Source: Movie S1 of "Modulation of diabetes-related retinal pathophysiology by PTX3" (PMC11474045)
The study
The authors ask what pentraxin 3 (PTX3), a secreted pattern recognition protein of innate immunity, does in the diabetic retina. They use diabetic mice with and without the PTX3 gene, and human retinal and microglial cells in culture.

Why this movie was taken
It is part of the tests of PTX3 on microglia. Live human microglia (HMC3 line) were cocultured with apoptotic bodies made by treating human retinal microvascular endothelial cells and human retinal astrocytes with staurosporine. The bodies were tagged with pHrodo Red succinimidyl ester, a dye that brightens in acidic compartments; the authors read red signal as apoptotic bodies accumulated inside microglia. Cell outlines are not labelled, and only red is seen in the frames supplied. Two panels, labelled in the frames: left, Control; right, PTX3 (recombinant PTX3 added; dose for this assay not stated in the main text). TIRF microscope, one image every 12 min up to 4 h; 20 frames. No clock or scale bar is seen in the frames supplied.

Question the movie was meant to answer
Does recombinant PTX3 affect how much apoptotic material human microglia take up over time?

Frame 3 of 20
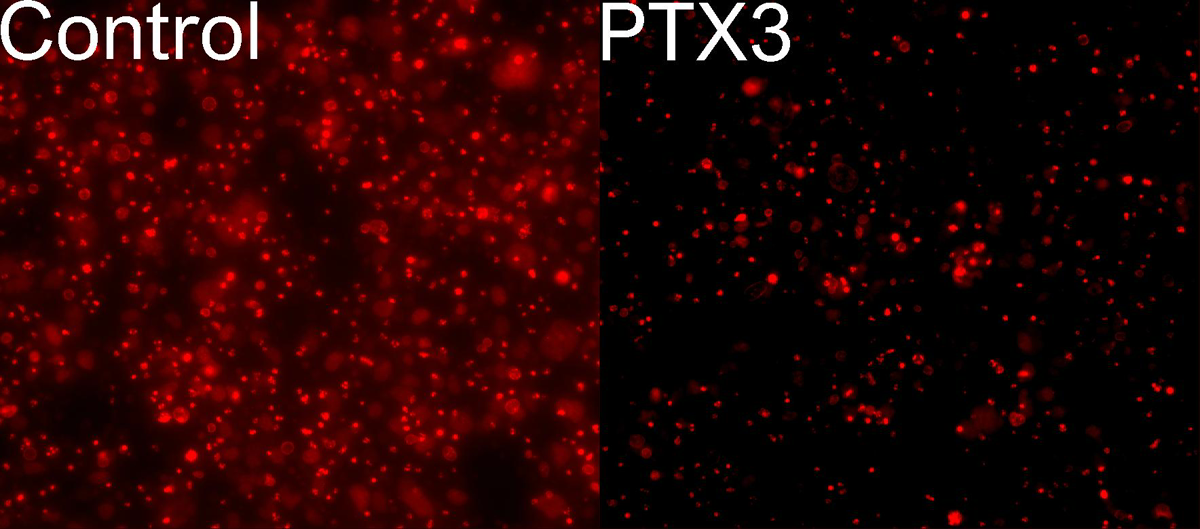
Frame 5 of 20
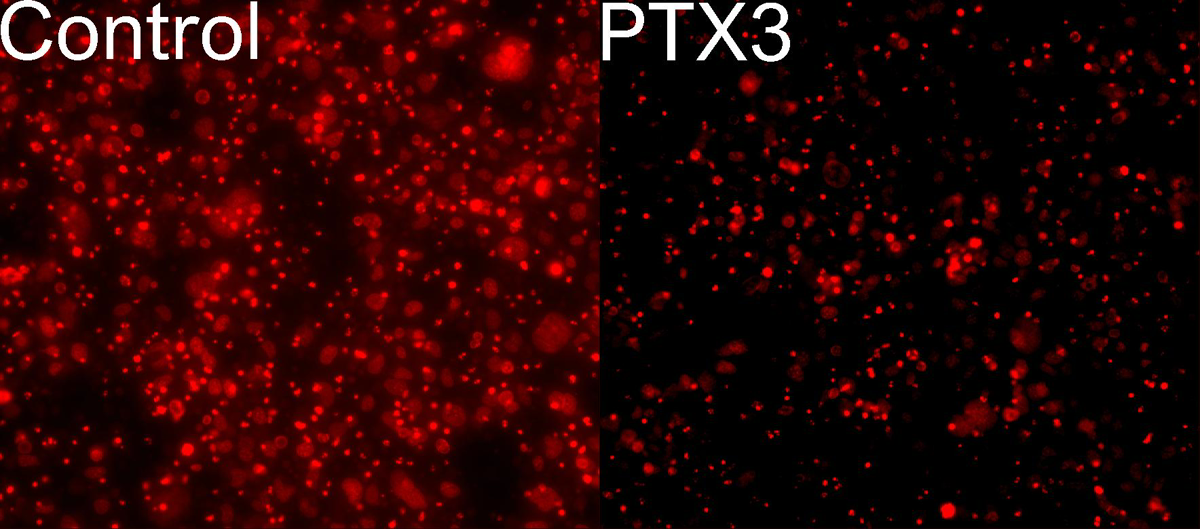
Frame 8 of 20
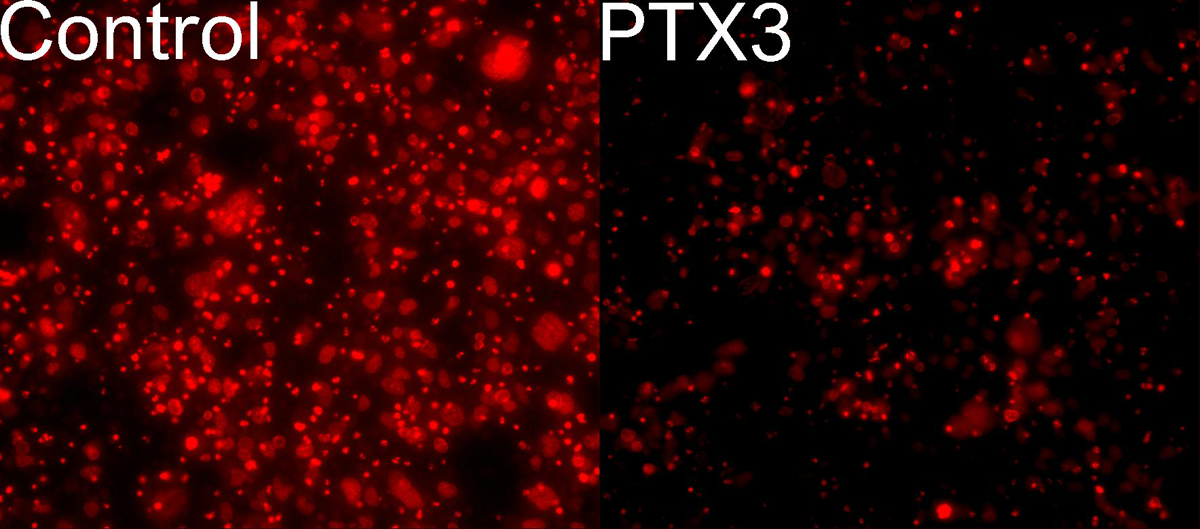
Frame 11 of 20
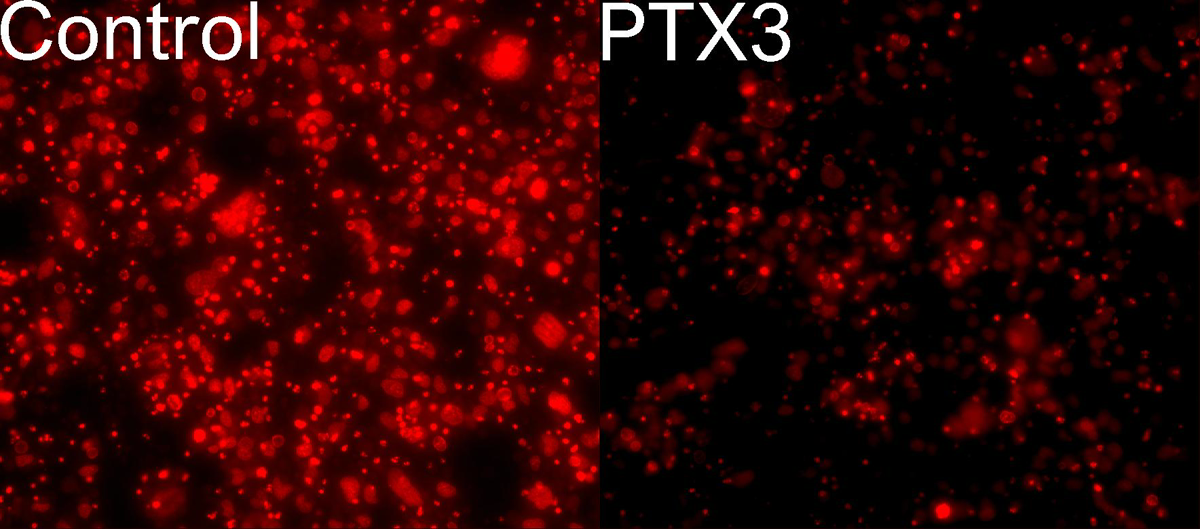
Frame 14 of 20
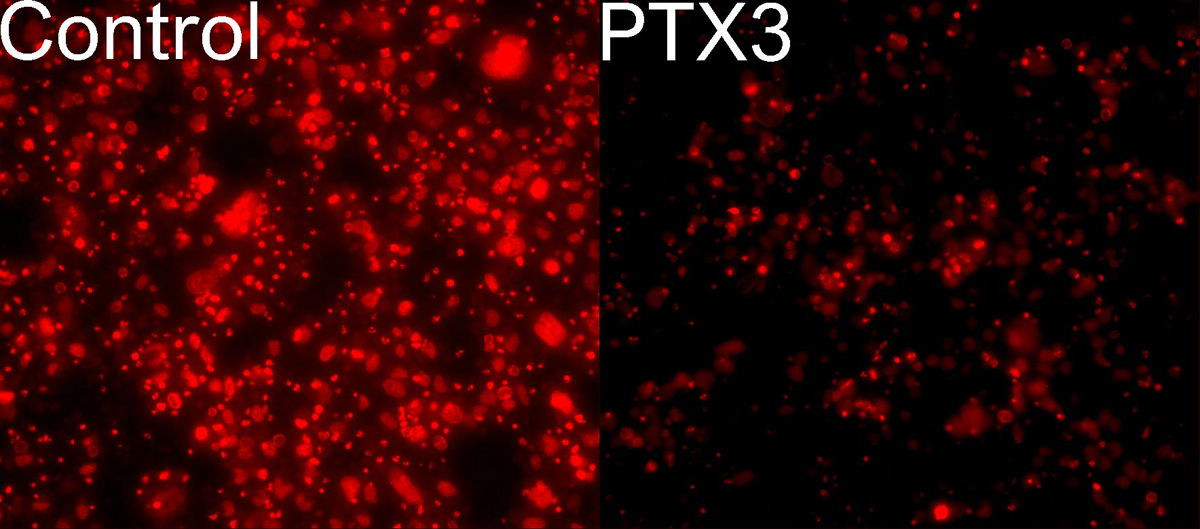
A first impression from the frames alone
Debris moves as if fixed to a contracting sheet, with displacement greatest near the dark space. Seen: bodies on several sides shift inward. The lower members of the upper cluster move clearly toward the dark space while its top member hardly moves that way, so the cluster stretches. Motion slows by about frame 14 and the puncta stay separate. Inference: such a strain gradient fits one contracting cell or a connected cell layer carrying attached bodies, rather than individual phagocytic captures. The movie may therefore contain a mechanical response to apoptotic load, or cell rounding, that a total-signal readout would miss. No comparable convergence is evident with PTX3.

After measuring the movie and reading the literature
Cell debris drawn together around one spot
In the one untreated field shown, 36 of 40 reliably tracked bits of dead-cell debris around one dark spot slide toward it over about an hour and a half and then stop; a contracting, unlabelled microglial cell could do this, but the movie cannot show that one is there.

No test in this movie can show that a microglial cell causes the motion: there is no cell label, no scale bar, no microglia-free dish, no inhibitor and no second field. What can be shown is the motion itself.

Once the drift shared by both panels is removed, one patch in the Control field stands out. Around x 295, y 220, 24 of 24 bodies within 80 px and 36 of 40 within 100 px move inward between frames 5 and 14; at 130-170 px it is 31 of 58, as expected by chance. The inward flow of 7.4 px exceeds all 150 random fields with the same spatial correlation (maximum 5.6). The same test finds nothing in PTX3 (2.0 against a null median of 2.2). Thinning Control to 150 tracks keeps the patch, so lower body density does not explain the absence. Still, this is one field against one field and says nothing about PTX3.

Inside 80 px the bodies behave like marks on a shrinking surface: about 15% on each axis, area 0.71 (0.64-0.76) of the start. The first reader's stretched upper cluster is the edge of this patch, its lower members moving 12-13 px and its top members 1-3 px. At the rim, close neighbours often part by more than 9 px (15 of 77 pairs, against 25 of 517 further out). That favours a bounded patch over a wide connected sheet.

Several measurements go against a simple story. Four of 16 bodies at 80-100 px move outward. Motion slows in both panels at about the same time, so the stop is not special to the patch. Small converging bodies do not brighten more than others, but the lumpy mass and the central haze do, so uptake or thickening there remains possible. A refocus coincides with the pause at frames 7-8.

Beside the patch, between frames 6 and 8, bodies in one area fall from 7 to 0 and a compact rosette appears next to it, with nearly unchanged summed red. It fits a retracting process, or a mat tearing.

I put one contracting or rounding cell, or a small cell patch, at about 55%, a passive debris mat at 25% and phagosome transport at 15%; these are judgements. The paper plots only total fluorescence (Fig. S14). The nearest work I opened shows microglia pulling on tissue in zebrafish, and bead fields around contracting cells are known. What is left is a single new case and a caution: gathering can make debris look clumped with little change in total signal.

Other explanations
1. Passive collapse, settling or tearing of a debris mat (about 25%). For: motion slows everywhere; a bare gap opens within 12-24 min beside the patch. Against: only one place in the Control field shrinks this strongly. A microglia-free dish is the missing test.
2. Phagosome transport to the cell centre (about 15%). For: centripetal, known; the lumpy mass brightens. Against: 3 um phagosomes move about 2.3 um/min, while here bodies share one slow strain for about 90 min. Pixel size is unknown, so the speed comparison is inference.
3. Cell rounding from light or toxic load is included in the best guess; it cannot be separated from active contraction.
4. Drift, focus or scale artefact (under 3%). Focus does change and may cause the 7-8 dip, but bodies beyond 170 px move only 0.0-0.2 px/frame inward.
5. Chance (under 2%): 0 of 150 correlated nulls.

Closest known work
Nearest: PMC11487088 (opened). Zebrafish microglia pull astrocyte processes centripetally (54 events reported from 43 cells) and contract a wound. Same: microglial traction and convergent displacement. Differs: in vivo, labelled, tissue rather than debris. What is left as new here is only the case: a shrinking patch of apoptotic bodies in a pHrodo uptake assay, once.
PMC6478854 (opened): contracting myofibroblasts move marker beads on collagen, mapped by PIV. Same: convergent bead field. Differs: collagen and myofibroblasts.
PMC5719076 (opened): centripetal phagosome transport in macrophages; faster, single phagosomes.
PMC2195451 (opened): migrating cells clear a bead layer; like the bare gap, no strain map.
PMC8267657 (opened): review linking myosin II and ROCK to microglial shape and process retraction.
PMC9485704 (search listing only): MerTK binding drives myosin II at phagocytic cups in RPE.

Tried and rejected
A phase-correlation call failed on an argument and was replaced by template matching. A second Control convergence: next-best patches are no stronger than the largest expansions at the same radius. Early PTX3 convergence, frames 1-5: divergence -0.095 against +0.108, no excess. Late PTX3 darkening: diffuse blobs fade in place, bodies do not move. Affine strain beyond 80 px: poor fit. Simple shuffling as the only null: replaced by a correlated null. My first draft said converging bodies show no sign of extra acidification; narrowed, because the lumpy mass and the central haze do brighten. First draft also put a contracting cell at 65%; lowered, since no test separates it from a passive mat.

